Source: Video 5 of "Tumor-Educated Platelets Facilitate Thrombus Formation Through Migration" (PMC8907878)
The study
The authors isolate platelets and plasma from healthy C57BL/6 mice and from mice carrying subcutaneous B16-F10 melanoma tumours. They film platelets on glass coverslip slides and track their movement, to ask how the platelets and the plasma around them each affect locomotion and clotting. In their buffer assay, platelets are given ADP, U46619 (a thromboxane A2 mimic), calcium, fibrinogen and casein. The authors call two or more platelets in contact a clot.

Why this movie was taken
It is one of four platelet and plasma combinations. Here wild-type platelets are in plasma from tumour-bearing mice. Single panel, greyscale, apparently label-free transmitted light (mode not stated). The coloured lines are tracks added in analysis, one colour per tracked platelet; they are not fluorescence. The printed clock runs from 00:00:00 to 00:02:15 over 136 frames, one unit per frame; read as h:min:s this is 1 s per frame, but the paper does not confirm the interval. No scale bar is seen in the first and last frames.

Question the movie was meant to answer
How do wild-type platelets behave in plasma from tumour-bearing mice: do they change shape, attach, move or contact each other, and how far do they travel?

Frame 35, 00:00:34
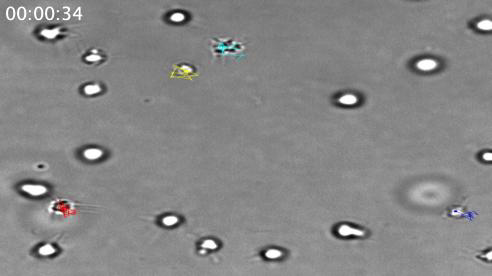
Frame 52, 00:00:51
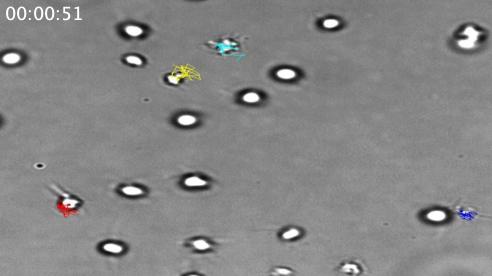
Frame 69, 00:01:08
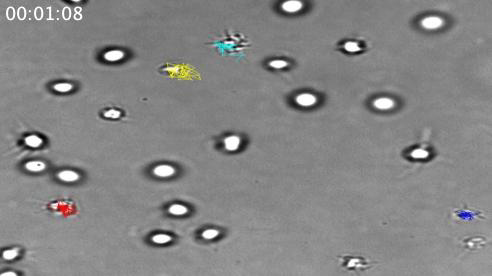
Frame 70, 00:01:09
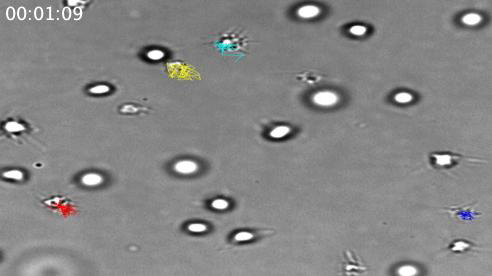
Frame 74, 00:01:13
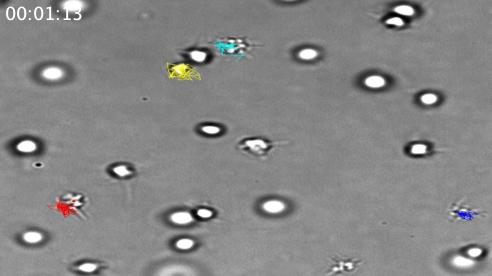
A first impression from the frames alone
One anchored platelet explores a fixed territory that fills in without growing, as on a leash of set length. Seen in frames: its track reaches nearly its full width by about 34-43 s, then becomes denser for some 90 s with little outward growth. The upper-centre and lower-right anchors stay in tighter patches. Established knowledge: a Brownian body on a tether shows a plateau in squared displacement, while a crawling cell does not. Inference: each platelet may hang from a contact of different length or compliance, such as a filopodium, membrane tether or fibrin strand, and path length would then measure tether looseness and sampling rate, not locomotion. The fixed leash goes beyond the swinging already noted.

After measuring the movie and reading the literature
A loosely held platelet wobbles in one spot
In plasma from tumour-bearing mice, one platelet jiggled about 2 to 3 micrometres either side of a fixed point for the whole time it was tracked without travelling, so for this platelet the 'distance' its track adds up is almost all back-and-forth movement.

A platelet that crawls should leave where it began; one held at a point should wander around it. In Video 5 the yellow-tracked platelet, 1 of 1 that I curated, does the second.

What could not be tested comes first. The contact is never seen, so tether, filopodium and fibrin strand are untested; so is thermal against active motion. Contact imaging, actin inhibition and fibrin lysis need new experiments.

What is seen: I relocated the body in 100 of 115 frames, 31 by hand, and corrected stage drift of about 10 px left and 8 px up and a vertical squeeze of about 1.75. Squared displacement reaches 435 px2 by lag 2 and stays at 390-554 to lag 80, around twice the positional variance (446). The centre shifts 0.17 +/- 0.71 um. The patch does still grow: 62% of its hull is filled by frame 43, as repeated sampling of a stationary cloud gives; a free walk gives about 16%. A fixed search window could hide an escape, but the authors' own track stays in the same patch.

The pattern is not general. Of 7 plasma platelets with an image-based MSD, 4 are broadly flat, 1 is uneven, 1 is too short and 1 in Video 4 rises; two of three other plasma movies show a plateau. By overlay area, 11 of 27 plasma tracks fill early against 0 of 6 in buffer, so most plasma tracks do not. The red track here expands late.

'Stationary anchor' is supported for this platelet; 'leash of set length' is not. The cloud is slightly flatter than Gaussian, but the overlay hides its centre, and restoring hidden frames weakens this.

Timing is inference. Fig 1E labels Video 1's last scene 45 min where its clock says 4 min. If plasma frames are also 8-11 s apart, the wobble matches ordinary diffusion of a platelet-sized body; at 1 s it would be too fast. The plasma interval is unstated.

The paper already reports small-range movement without complete attachment and shows the confined patch in Fig 2F, but plots path as migration. For this platelet path falls from 199 to 17 um when every 16th frame is used. That is shown for one platelet, with localisation error unmeasured. Confined Brownian motion on tethers is well described for bacteria (PMC5491521); what is left as new is its measurement in a platelet, a new case of a known kind. Replotting Fig 2A as net displacement would test the wider reading.

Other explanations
1. Crawling or slow migration. For: the authors call it migration; Video 4 blue and the red track here keep expanding. Against, for this platelet: plateau and no net shift. About 4%.
2. Leash of set maximum length rather than a springy or bending contact. For: kurtosis 2.25 (bootstrap 1.91-2.75), Gaussian null median 2.86. Against: returning the 15 hidden frames to the centre gives 2.5, and the early, less masked frames alone give 2.2-2.35 from only 39 points; the overlay masks the centre. Unresolved, about 30% given a tether.
3. Active filopodial swinging. For: projections and changing outline. Against: step size fits passive diffusion only if the interval is 8-11 s. About 30%.
4. Artefact (window, overlay masking, hand placement, identity swap between frames). The authors' unwindowed track agrees, but identity across frames is assumed. About 8%.
5. Caging in a fibrin mesh. Nothing seen either way. About 10%.

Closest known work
Nearest opened: PMC5491521 (passages). Bacteria on glass show confined Brownian motion on tethers with position maps, autocorrelation and levelling MSD. Same idea and analysis; differs in cell, amplitude (tens of nm against about 1.3 um) and in resolving reattaching bonds by AFM.
PMC7281675 (opened, passages): platelets on fibrinogen sense the surface with transient filopodia and spread partly; no confined-motion measurement in the passages returned.
PMC8907878, the source (opened): states small range and incomplete attachment.
PMC13385270 (abstract opening only): integrin-rich platelet tethers stay anchored while bodies detach, under flow. PMC6187709 (abstract only): tethered particle motion of beads on DNA.
Left as new: a measured plateau and zero net shift for one platelet in plasma, and the path-length consequence. Not found in my searches, which reach only open titles and abstracts.

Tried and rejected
Automatic peak finding jumped to passing cells, so I curated. The strict passer-by filter left 34 yellow frames and a noisier MSD (458 at lag 1, 1003 at lag 2, about 785-909 at lags 5-20), larger than the curated values though also not rising; not used for size. 'Full by 34-43 s' rejected (62% of hull). Set-length leash not established. Raw upward shift traced to drift. Clock of 1 s per frame rejected for Video 1, doubtful for this movie. My first draft said the plateau repeats in 3 of 3 plasma movies; the count is 2 of 3. The assay methods paper was not found.

